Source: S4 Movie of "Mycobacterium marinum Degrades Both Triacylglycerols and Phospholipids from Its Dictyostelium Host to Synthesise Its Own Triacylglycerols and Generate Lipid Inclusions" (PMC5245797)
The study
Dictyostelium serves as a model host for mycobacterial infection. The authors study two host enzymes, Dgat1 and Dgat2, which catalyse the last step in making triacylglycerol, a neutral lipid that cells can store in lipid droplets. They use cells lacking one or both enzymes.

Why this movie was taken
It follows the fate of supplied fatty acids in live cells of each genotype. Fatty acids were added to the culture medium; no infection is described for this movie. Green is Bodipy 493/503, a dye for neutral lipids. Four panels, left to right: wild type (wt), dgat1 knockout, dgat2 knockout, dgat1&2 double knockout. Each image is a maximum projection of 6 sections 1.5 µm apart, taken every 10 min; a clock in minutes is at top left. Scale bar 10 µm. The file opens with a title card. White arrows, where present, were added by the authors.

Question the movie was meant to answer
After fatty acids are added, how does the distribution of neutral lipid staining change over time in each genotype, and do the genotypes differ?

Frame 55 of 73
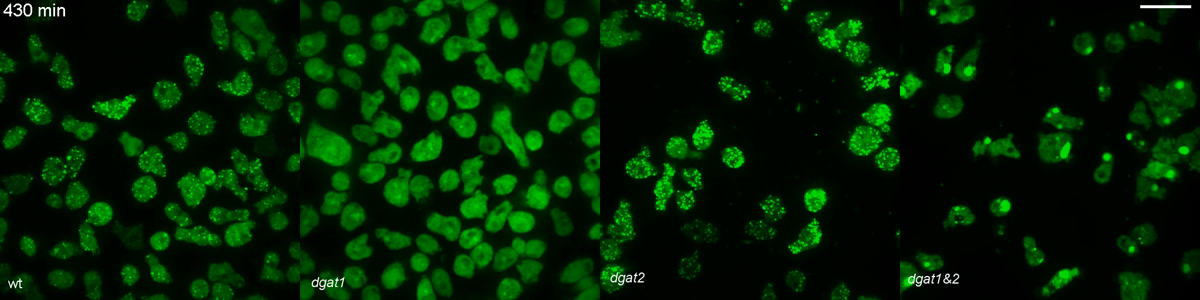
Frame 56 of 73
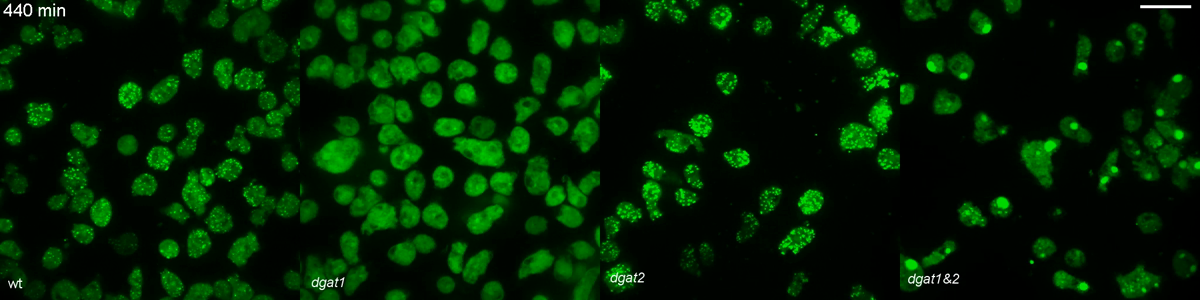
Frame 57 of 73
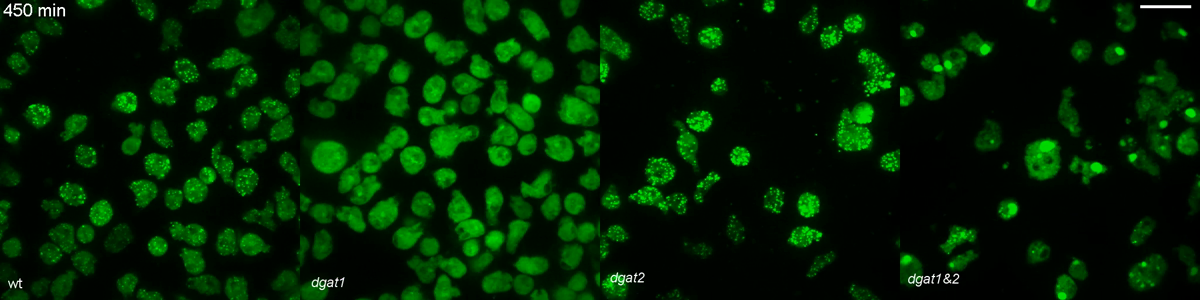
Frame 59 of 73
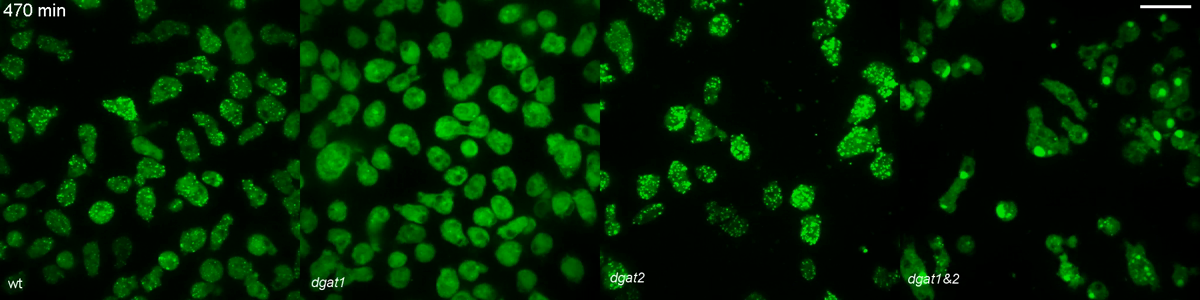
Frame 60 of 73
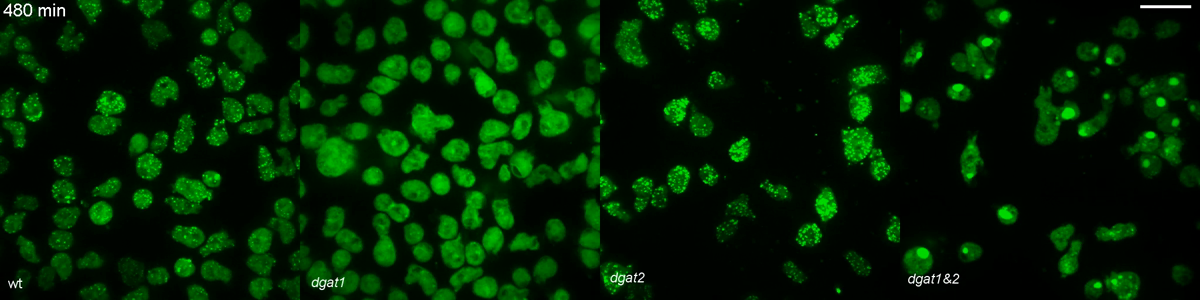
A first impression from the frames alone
Double-knockout deposit seems to deform with the cell and recover, unlike a surface-tension-rounded oil droplet. Seen: the dominant body is rounded at 410 min, long and narrow near the margin at 430 min, compact at 440 min, broad against one side at 450 min and oblong at the margin at 490 min. Established: a free micrometre-scale oil droplet should stay nearly round. Inference: the mass may be soft folded membrane, a liquid-crystalline or gel-like lipid phase, or packed smaller bodies. Rotation, projection and uncertain cell identity remain alternatives.

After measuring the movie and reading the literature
Lipid-dye bodies change outline in fat-storage mutants
In amoebae that cannot make storage fat, the large dye-bright bodies formed after fatty acid feeding sometimes look elongated along the cell edge and sometimes roundish; the authors already showed them to be piled-up internal membrane, but whether they truly bend, merely tilt, or are two bodies side by side cannot be told here.

Limits first. Whether these bodies bend and recover needs fast unclipped 3D imaging, which does not exist here. Two indirect tests that could be run went against it.

When Dictyostelium lacking both Dgat enzymes is fed fatty acid, cells build large Bodipy-bright bodies instead of many small droplets. The first reader saw one switch between round and elongated and proposed soft membrane or gel rather than oil.

The change of outline is real for the one body tracked: 14 of 22 frames have aspect ratio below 1.35 and 4 of 22 above 1.5, with a maximum of 2.18 at 430 min and 1.25 ten minutes later. Blurred, clipped discs of similar size stay below about 1.1. In the panel as a whole, 41 of 297 sampled bodies exceed 1.5, and the most elongated tend to lie along the cell margin (13 of 17 against one third by chance; 7 of 8 under stricter selection). The same cells are sampled repeatedly, so these counts are not independent.

Against deformation: elongation does not follow cell shape (rho -0.08); in the track the long and short axes are not anticorrelated (rho 0.02, or -0.22 without the two largest frames, neither significant), as squeezing at constant volume would require; and 20 of 41 elongated bodies have a waist or a close neighbour. The 430 min body itself has a waist and may be two bodies in contact. Tilt of an irregular rigid mass is disfavoured by a random-orientation model but not excluded. The 490 min endpoint cannot be assigned to the same body. 'Seems to deform with the cell and recover' is therefore narrowed to 'its projected outline varies'.

What the body is made of is answered in the source paper. Electron micrographs of fed cells show dense folded membrane with ER strands; an ER marker fills the live bodies; triacylglycerol is almost absent. Fig 5A already shows oblong bodies at the cell edge, and S2 Fig argues against gross cell death after 3 h. 'Soft folded membrane' is thus right about folded membrane, while 'soft' is untested. A uniform oil droplet is very unlikely on those data, not because of shape. Gel phase remains open; the paper's protocol uses palmitate, and stiff ER rods are known elsewhere.

The nearest precedent is plant organized smooth ER, which alternates between ovoid and spherical forms. What is left is the same behaviour in ER expanded by lipid overload, in one recording, seen only as outline. No other movie of the paper shows these cells. Interest is low.

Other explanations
1. Tilt of a rigid irregular lump as the sole cause (about 25%). For: EM shows irregular masses; a 17x11.8x7.7 px ellipsoid can match seven of eight outlines of f52-f59; axes not anticorrelated. Against: under random orientation at least 4 of 8 majors below 12.5 px has P about 0.01, and at least 5 of 8 AR below 1.35 P about 0.006. Weak: orientation need not be random and the axes were chosen after seeing the data.
2. Two bodies touching, overlapping or merging as the sole cause (about 25%). For: waist or close neighbour in 20 of 41 elongated bodies, waist in 6 of 17 at AR>1.7, including f55; seen by eye at f15 and f46. Against: 11 of 17 lack a waist; high solidity (0.93-0.96) at f55, though clipping can hide a seam.
3. Motion smear during the stack (about 5%). A 9.9 px disc smeared to 16.8 px would have area 145; f55 has 99 and a narrower width.
4. Uniform neutral-lipid oil droplet (about 5%). Against: almost no TAG, EM and GFP-HDEL. A free single-monolayer droplet should stay nearly round (established physics); roundness here does not itself discriminate.
5. Gel-like membrane as a component (about 10%). The paper's LD-induction protocol uses 200 uM palmitate; stiff ER rods occur in mammalian cells. No straight rods seen here; not tested.

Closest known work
Nearest: PMC8430881 (opened): plant organized smooth ER domains induced by the HMG-CoA reductase membrane domain show 'a slow but steady change in shape, alternating between ovoid and spherical forms'. Same: compact ER aggregates with round and ovoid outlines in live cells. Differs: plant and protein-driven. Left as new: only the lipid-overload, TAG-deficient amoeba case, and only as a projected outline.
PMC5245797 (source, opened): identifies the bodies as ER proliferations.
PMC13081923 (preprint, opened): rigid multilamellar ER rods from saturated lipid demixing, stained by BODIPY 493/503; straight tubes, mammalian cells.
PMC5612234 (opened): dgat1/2 double mutant lacks TAG on palmitate; membrane lipids accumulate in ER; no shape dynamics in the passages read.
PMC4000106 (Du 2014): tried, not in the open collection.
PMC11790888 (not opened; abstract): fatty acid partition sets ER size in yeast.

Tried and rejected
Noise or pixelation: rejected by disc simulation. Simple motion smear at f55: rejected by area and width. Coupling to cell elongation: none. Constant-volume squeezing across the track: not supported; my earlier use of f53-f55 alone as evidence for squeezing is withdrawn. My earlier statement that f55 has no notch is withdrawn: the width profile flags a waist. Threshold dependence: f55 robust; f57 merges at threshold 150 (solidity 0.73). Rigid rotation: disfavoured, not excluded. Failed scripts: checks. Round controls from wild type, dgat2 and S1 Movie: unusable. Neighbour's body not visible at f50 and f61: not pursued. Absolute sizes not relied on: cells measure only about 4-6 um by the movie's bar.

